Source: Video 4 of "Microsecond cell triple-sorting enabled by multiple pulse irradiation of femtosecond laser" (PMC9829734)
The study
The authors build a microfluidic chip in which flowing beads or cells are detected by fluorescence, and femtosecond laser pulses are then focused in a pocket in the channel wall to exert a force on the passing object. They test how pulse number, interval and energy affect its path.

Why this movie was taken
It is the cell test with double pulses. The sample is rat PC-12 cells, green CMFDA-stained cells mixed with unstained ones. The view is greyscale transmitted light, so fluorescence is not shown. One panel: a main channel (70 µm wide, 20 µm high) with the pocket (40 µm wide, 60 µm long) on its lower wall, and three outlets at right (15, 15 and 40 µm wide). Cells flow at about 200 mm/s. Stated settings are 8 µJ per pulse, 6 µs between pulses. The high-speed camera ran at 100,000 frames per second (10 µs per frame); whether every frame is kept here is not stated. No clock or scale bar.

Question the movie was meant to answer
What happens in the pocket and channel around the pulses, and what path does a cell take, into which outlet?

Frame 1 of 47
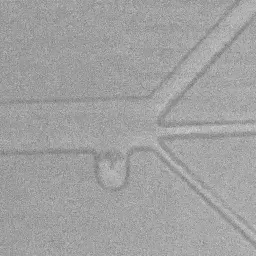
The system is a suspension of rat PC-12 cells, neuroendocrine cells roughly 10-15 µm across in other work, carried one after another through a microchannel. Freed from any substrate, each cell goes where the liquid takes it. At this scale flow is laminar, so a cell's position across the channel should set its outlet: the wide branch on the side opposite the pocket, the narrow middle one, or the narrow one on the pocket's side. The wide branch probably draws most of the flow.

The experiment asks whether two femtosecond pulses, 6 µs apart, can shift a cell onto another streamline. Focused pulses in water are known to make plasma, a pressure wave and a short-lived vapour bubble; here its growth and collapse would probably drive liquid through the pocket mouth and drag the cell along. At 200 mm/s a cell moves about 2 µm per 10 µs, so the push must be well timed.

For now no cell can be identified with confidence in the channel, and no clear, rounded bubble fills the pocket. A dark, irregular patch does sit across the pocket mouth, with a projection inward; it could be a cell, trapped material or an early laser effect, and this single frame cannot decide. CMFDA staining cannot be judged in transmitted light.

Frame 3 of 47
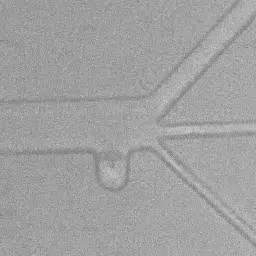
The system is still in its undisturbed state: no vapour bubble has opened in the pocket, and no PC-12 cell can be picked out of the noise in the channel or outlets, so there is no path to trace yet.

The dark patch at the pocket mouth stays in place through these frames, with only slight changes in its outline that are no larger than the flicker. That weakens the early-laser-effect reading, because a growing or collapsing bubble should change visibly within tens of microseconds. A cell in midstream would have moved only about 4 µm over two 10 µs steps, if no frames were dropped, so staying put this briefly is weak evidence. Liquid in a side pocket also moves much more slowly than the main stream, so the patch could be a cell lingering at the mouth, stuck debris, or a mark on the chip. If it remains fixed for many more frames, a free-flowing cell becomes unlikely.

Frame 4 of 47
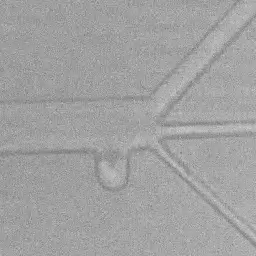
The pocket has not visibly changed: it holds no vapour bubble, and no PC-12 cell can yet be followed through the channel or into an outlet. A very faint dark trace stands at the upstream edge of the view, about 16 µm from the pocket-side wall. It is barely above the noise, so it may be a cell entering or only grain. The small differences along the walls and at the branch point are no larger than the compression flicker, so they are not signs of liquid being pushed.

The dark patch still sits across the pocket mouth with its inward projection. If no frames were dropped, one more 10 µs step would carry a midstream cell only about 2 µm, so the patch's persistence adds just a little weight to something held or fixed there, and a slow cell in the pocket's sheltered liquid is not excluded. An unlabelled cell is mostly water and bends light only slightly more than the medium around it, so a cell could be in the stream yet nearly lost in this noise.

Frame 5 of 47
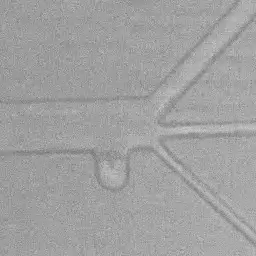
A PC-12 cell is probably now riding the main stream toward the pocket. A compact dark spot, clearly above the noise, lies about 100 µm upstream of the pocket mouth and only about 16 µm from the pocket-side wall. A faint trace lay in the same lane, about 20 µm farther back, one frame earlier, so one body moving downstream is likely. A cell carried in the lane nearest the pocket is where a short push from the pocket mouth should act most strongly. Without that push, laminar flow would probably deliver it to one of the outlets on the pocket's side.

A 20 µm step is about ten times what 200 mm/s allows in 10 µs, so either frames were left out or the liquid runs faster than stated; one step is too little to decide.

No vapour bubble has opened in the pocket, and the dark patch at its mouth differs only within the flicker. Both pulses, 6 µs apart, would fit inside one frame interval, so the simplest reading is that the laser has not yet fired, although a bubble that grew and collapsed between exposures cannot be ruled out.

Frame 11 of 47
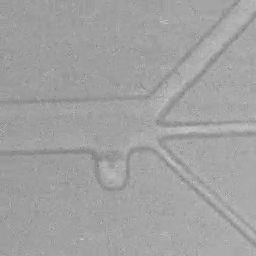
The main stream is now carrying the PC-12 cell along the pocket-side wall to the upstream corner of the pocket mouth. A compact dark body advances in a straight lane, holding about 16 µm from that wall, in steps that average roughly 16-18 µm per frame. It keeps to the lane with no drift toward midstream, as a cell in undisturbed laminar flow should. This is its course before any pulse: close to the pocket's side, well away from the wide outlet.

At the stated 200 mm/s, such steps would take about 80 µs each, so this file probably keeps only about one frame in eight, unless the flow was much faster. Times counted at 10 µs per frame are therefore minimum values.

The cell fades as it nears the pocket. It is faint throughout, so its darkness does not report its state.

No vapour bubble opens in the pocket. The dark patch stays across the mouth while the cell travels about 90 µm, so it is not a cell riding the main flow. Judged against the 40 µm pocket, it is also wider than one typical PC-12 cell; stuck debris or a mark on the chip fits better, though slow material in the sheltered liquid remains possible.

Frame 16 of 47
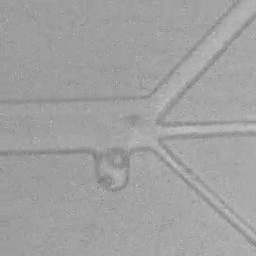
The laser has now probably fired, and the PC-12 cell has been displaced away from the pocket. The cell's trace weakens as it passes the pocket mouth, in its old lane about 16 µm from the wall, and is lost a frame before this one. Now a compact dark body stands near midstream, about 40 µm from the pocket-side wall and just before the divider between the wide and middle outlets. The simplest reading is one cell shifted sideways by roughly 25 µm within one or two frame intervals, after holding a straight lane for many frames. It is about 30 µm less far downstream than its earlier pace predicts, so the disturbance probably slowed it too. The lost frame leaves a small chance that this is ejected material.

The pocket responds at the same moment. A small bright spot appears just inside its mouth, against the downstream wall, consistent with plasma light or scattered laser light; a weaker glow there a frame earlier leaves the firing time uncertain by about a frame. By the next frame the spot is replaced by a dark-rimmed body about 30 µm across with a bright centre, and a dark patch about 18 µm wide appears in the deep opposite corner. The rimmed body is probably gas left after collapse, since gas refracts light far more strongly than a cell does. The driving bubble itself is not resolved: cavities from such pulses last about 10 µs in other work (PMC9643501).

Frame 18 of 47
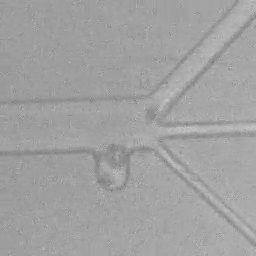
The displaced PC-12 cell is now being carried into the mouth of the wide outlet. It first moves straight downstream in its new midstream lane, with no further shift away from the pocket, which suggests that the sideways push was already spent. It then turns and passes just on the wide-branch side of the divider tip. This last turn therefore probably comes from streamlines bending into the branch, while the earlier jump between lanes is what put the cell on those streamlines. It stays compact, roughly 15 µm across, and follows a continuous path, which makes a secondary bubble less likely.

It covers about 13-15 µm per frame, close to its pace before the pulses. Its shift coincides with the pocket's response, so a laser-driven push is well supported, although the liquid's motion itself is not visible.

In the pocket, the dark patch in the deep corner stays in place. The bright-centred body keeps its size, near 30 µm, and drifts about 3 µm toward the mouth, probably residual gas in slowly moving liquid.

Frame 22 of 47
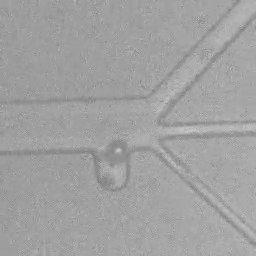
The wide outlet has taken the PC-12 cell and is carrying it away fast. One compact body runs from the branch mouth to about halfway along the visible branch, its first step about 20 µm and the later ones roughly 26-33 µm per frame, about twice its pace in the main channel. That speed-up supports the idea that this branch draws most of the flow. Its contrast stays well above the noise at every step; it only looks faint by eye against the bright liquid of the branch. Nothing comparable enters the middle or pocket-side branch. The cell shows no fragmentation at this resolution, but whether its membrane is intact cannot be judged.

In the pocket, the body at the mouth now has a clean round outline with a dark rim and a bright centre, bulging slightly into the main channel. At about 27-30 µm across, it is too large for a typical single PC-12 cell and is most likely a gas bubble acting as a lens. It holds its size while it rounds up. Vapour cavities made by such pulses last about 10 µs, whereas gas left behind, mostly dissolved air, can last milliseconds or longer (PMC9643501), so this is probably residual gas rounded by surface tension.

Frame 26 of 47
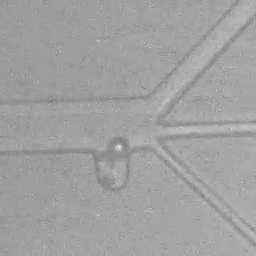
The PC-12 cell now completes its path through the wide outlet and leaves the view. It keeps about 30 µm per frame along the branch, reaches the edge of the field one frame before this one, and is then gone. Nothing returns to the fork, and no second cell can be followed.

Meanwhile the main stream is probably dragging the residual gas bubble out of the pocket. Between frames the bubble creeps outward and slightly downstream until much of it bulges into the main channel beside the pocket's downstream corner. It advances only about 1 µm per frame, far slower than the cell, so something holds it back. A body some 27-30 µm wide cannot be a free sphere in a channel 20 µm high. It is probably flattened against roof and floor, where wall friction or pinning would slow it, perhaps helped by the dark material still lying across the mouth.

The bubble moved late and slowly, after the cell had already entered its outlet, so this creep did not steer that cell.

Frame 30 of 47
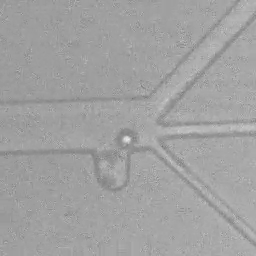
The residual gas bubble is now leaving the pocket, and the main stream carries it faster as more of it enters the current. It moves downstream and away from the pocket about equally, riding over the downstream corner. Its steps grow from roughly 2 µm to 5 µm per frame, compared with about 1 µm earlier. Liquid is fastest away from the walls, so greater exposure probably increases the drag while contact at the mouth weakens. It still lags far behind the earlier cell, as expected if the roof and floor squeeze and slow it.

The bubble holds its width near 27 µm, which further favours stable gas over collapsing vapour. A dark connection to the corner persists, and the dark band across the mouth thins as it leaves, so part of that band was probably the bubble's edge or material attached to it.

No second PC-12 cell can be followed. The bubble now narrows the passage ahead of the fork, and could disturb streamlines for the next cell.

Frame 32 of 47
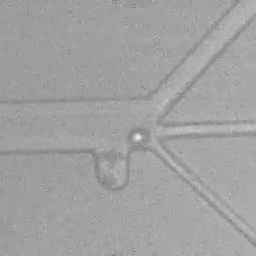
The main stream has now pulled the residual gas bubble free of the pocket and is carrying it toward the fork. The bubble's path turns from diagonal to almost parallel with the channel, and its steps lengthen to about 7, then 8 µm per frame, still short of the earlier cell's 12-16 µm. This acceleration suggests that the slow creep came mainly from the sheltered mouth and attachment there; squeezing by roof and floor probably explains only the remaining lag.

The bubble keeps its width of about 27 µm, so the gas is neither dissolving nor collapsing visibly. Dark material remains in the pocket mouth after it leaves, so at least part of the original patch is separate from the bubble, probably stuck debris or cell remains.

The bubble heads for the divider between the two 15 µm outlets, and would have to deform to enter either. Its route is not yet decided. No second PC-12 cell can be followed.

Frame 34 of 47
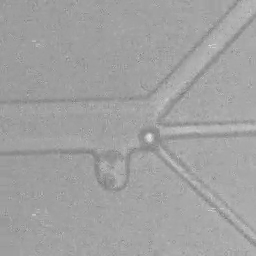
The residual gas bubble has reached the fork and now sits against the tip of the divider between the middle and pocket-side outlets, covering much of both entrances. It travels almost parallel to the channel, in steps of about 8.5 then 7 µm per frame, so the acceleration seen as it left the pocket has ended. The small drop, close to measurement error, may be early braking as liquid divides around the tip and the bubble meets openings narrower than itself.

The bubble still looks round and close to 27 µm across, so surface tension is holding its shape and it has not yet squeezed into a 15 µm branch. While it sits there it probably raises resistance in both narrow outlets and diverts more liquid into the wide one, which could bias a following cell independently of any laser push. No second PC-12 cell can be followed to test this. Dark material stays in the pocket mouth and deep corner, consistent with trapped debris.

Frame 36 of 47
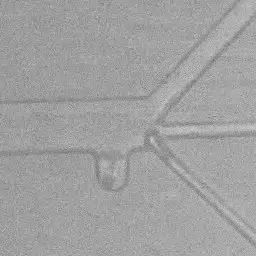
The residual gas bubble is now being squeezed into the pocket-side outlet, the opposite side of the fork from the earlier PC-12 cell. Its bright round centre first grows a tail into that branch, then becomes a thin streak along it, flanked by thickened dark edges. The rear still bulges at the entrance and advances only about 4 µm per frame, half its approach speed. Pressure behind it is probably working against surface tension, which resists bending the gas into a 15 µm passage.

The elongated body spans roughly 40 µm, close to what a 27 µm disc would need at that width, so the gas is probably deforming rather than dissolving or collapsing. My suggestion that it blocks both narrow outlets now needs narrowing: the middle entrance has largely reopened, and mainly the pocket-side branch should be plugged. The bubble's route says little about cell sorting, since it left along the pocket-side wall long after that cell. No second PC-12 cell can be followed.

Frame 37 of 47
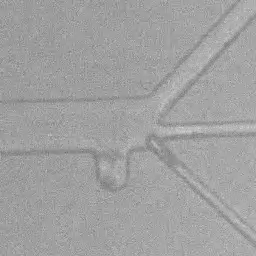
The residual gas bubble is now almost entirely inside the pocket-side outlet. Its rear bulge shrinks and withdraws from the middle entrance by very roughly 10 µm, and the gas becomes a narrow body with a short bright core and a denser dark zone farther along the branch. That dark zone probably marks the front meniscus, where curved gas bends light out of view; beyond it the outlet looks ordinary.

The rear contracts faster than the roughly 4 µm per frame it managed while bulging, which suggests that the slow step was deforming at the entrance. Once most of the gas is confined, less new curvature has to be created, so upstream pressure can push it on more easily. The middle entrance is now clear, so any remaining obstruction should be confined to the pocket-side outlet.

Dark material persists in the pocket's mouth and deep corner, and no second PC-12 cell can be followed, so the frame adds nothing to the sorting result.

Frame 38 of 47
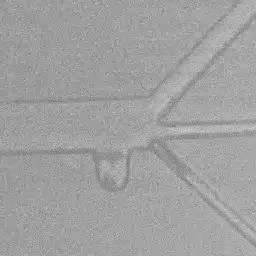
The outlet on the pocket's side has now swallowed the residual gas bubble, which the flow pushes along as a confined plug. Its rounded rear no longer projects past the divider tip, and the short bright core has shrunk to at most a small spot at the entrance. A dark, fairly even body fills the branch's width behind a front that has advanced roughly 15-20 µm in one frame. This is much faster than the entry step of about 4 µm, supporting the idea that deforming at the mouth was the slow stage.

The dark zone I called the front meniscus is probably most of the gas plug itself, its curved sides now bending light out of view. It spans roughly 45-55 µm, somewhat longer than the earlier estimate, perhaps through motion blur or liquid left in the branch's corners.

Dark material remains in the pocket, and no second PC-12 cell can be followed, so the sorting evidence is unchanged.

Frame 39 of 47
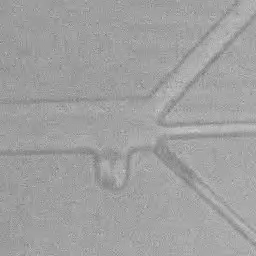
The residual gas bubble keeps moving down the pocket-side outlet as a confined plug, at about the pace of the previous step. Its dark front advances roughly 14-19 µm, with no sign of slowing, while the dark band still reaches back to the branch entrance. The last bright spot there is gone, which fits the rounded rear having been drawn in, so no flat or lens-like part remains to focus light. With most of the bending into the branch done, upstream pressure can probably spend itself on pushing the plug along.

The band now looks about 70 µm long. The earlier figure of 40 µm assumed a branch 15 µm wide, but the open width between the walls looks nearer 12 µm, and a flattened disc about 30 µm across would then need roughly 55-60 µm. Most of the band can therefore be gas; liquid left in the corners, a stretched rear or motion blur may supply the rest. No expansion of the gas is needed.

The middle and wide outlets stay open. No second PC-12 cell can be followed, and changes in the pocket's dark material are within the flicker.

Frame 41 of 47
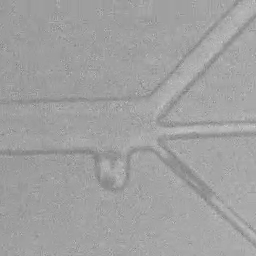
The residual gas bubble has now fully entered the pocket-side outlet and slides down it as one confined plug. Its rear has come free of the entrance, where a short stretch of clear liquid and both walls show again, so the flow is refilling the branch behind it. The front gains roughly 30 µm over the two steps and the rear about 20 µm, so the plug is briefly drawn out. The front averages close to 15 µm per frame, well above the roughly 4 µm of the squeezing stage, as expected once little further deformation is needed. A thin bright line along the plug probably marks its flatter middle, with the curved sides bending light away.

Clear of the entrance, the plug spans about 80 µm, so entrance shading is not needed to explain its length. That is somewhat more than the 55-60 µm expected in a branch about 12 µm wide. A rear still stretched from entry, liquid in the branch's corners and motion blur may contribute.

Dark material persists in the pocket, and no second PC-12 cell can be followed.

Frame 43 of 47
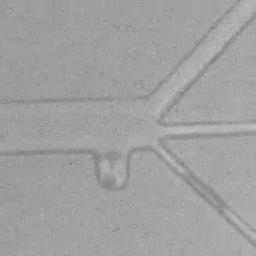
The pocket-side outlet is still carrying the residual gas bubble away as a confined plug, with liquid refilling the branch behind it. Over two steps the front advances roughly 20-25 µm and the rear roughly 30 µm, so a longer stretch of bright liquid between clear walls now separates the plug from the fork. The front is probably a little slower than the 15 µm per frame averaged before, although both ends are blurred.

Because the rear gains on the front, the dark length appears to shorten by very roughly 10 µm. Gas dissolving this fast is unlikely; a stretched rear relaxing under surface tension after entry could account for part of the earlier excess length, but the ends are too indistinct to settle it. The thin bright line persists along the plug, consistent with one continuous body.

The pocket keeps its dark material, and no second PC-12 cell can be followed, so the sorting evidence still rests on the one earlier cell.

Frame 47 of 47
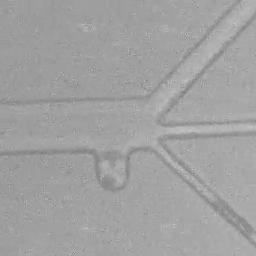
The pocket-side outlet is now carrying the residual gas bubble steadily away, with liquid refilling the branch behind it. The front advances roughly 50 µm over four frames, or about 12 µm per frame, so entry is over. The dark length shrinks a little more over the first step or two and then holds near 70 µm. That pattern fits a stretched rear relaxing under surface tension to a steady shape; gas dissolving would keep shortening the plug. A steady 70 µm is not far from what a flattened bubble about 30 µm wide needs in a branch about 12 µm across, with liquid lining its corners.

The gas has outlasted the pulses by about thirty frames, far too long for a pure vapour cavity. The steering impulse was therefore over long before this bubble left.

Dark material remains in the pocket, and no second PC-12 cell appears. The movie ends with one probable cell followed from the pocket-side lane, across to midstream as the pocket responded, and out through the wide outlet. A laser-driven deflection is well supported for this cell; one cell, with no unpulsed comparison, cannot show how reliable it is.

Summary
PC-12 cells in suspension go where laminar flow carries them, so a cell's position across the channel should choose its outlet. The laser should briefly drive liquid out of the pocket and shift that position. One probable cell enters the view at about frames 4-5 and runs straight along the pocket's side, about 16 µm from that wall, reaching the pocket mouth at frame 11. A bright spot at frame 15 probably marks the pulses. At frame 16 the cell lies near midstream, about 40 µm from the wall; it enters the wide outlet at frame 18, speeds up to about 30 µm per frame and leaves the view after frame 25. Residual gas rounds up at the pocket mouth by frame 22, leaves around frames 30-32, squeezes into the pocket-side outlet over frames 36-41 and is still travelling there at frame 47. Before the pulses the cell moves about 16 µm per frame. At 200 mm/s that means about 80 µs per frame and nearly 4 ms in all, not the 460 µs that 10 µs frames would give. In the paper's single-pulse bead movie a bead moves about 2 µm per frame, as expected for 10 µs, so this file probably keeps about one frame in eight.

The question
The movie answers it largely. The pocket responds at frames 15-16, although growth and collapse of the driving bubble are not resolved. At that moment the cell shifts by roughly 25 µm away from the pocket, having held its lane until then, and flow takes it out by the wide outlet. The gas that leaves by the pocket-side outlet is too late to have steered it. In the paper's single-pulse cell movie, a cell starting about 20 µm from the wall ends in the middle outlet; in the double-pulse bead movie a bead is also thrown toward midstream and material follows the wide outlet. These fit a stronger push from two pulses. The cell is lost for about a frame at the pocket, there is no unpulsed control, and CMFDA staining cannot be judged here.

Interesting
First, a gas bubble about 27-30 µm wide outlasts the pulses by some thirty frames and plugs one narrow outlet. The double-pulse bead movie leaves a similar bubble that also heads for the pocket-side outlet. It could redirect following cells and limit sorting rate. I am confident it persists, but its effect on cells is a guess. Tracer beads and closely spaced cells would test it.

Second, dark material lies across the pocket mouth from frame 1, and a patch in the deep corner, absent before, remains from frame 16 to 47. Both bead movies also show a dark mark near the mouth before the pulses and a new dark patch in the pocket after them, so trapped or lysed cells are not needed to explain either. Chip damage or trapped gas is likelier, but not shown. Inspecting the emptied chip and repeating pulses without cells would separate these.

Third, the cell fades beside the pocket mouth and is darker after the pulses. Beads also fade there, so the fading is probably optical or due to compression and not a sign of injury. Whether the push harms the cell is unknown. Propidium iodide uptake, calcium imaging and later survival of sorted, unpulsed and pulsed-but-unsorted cells would test for injury.

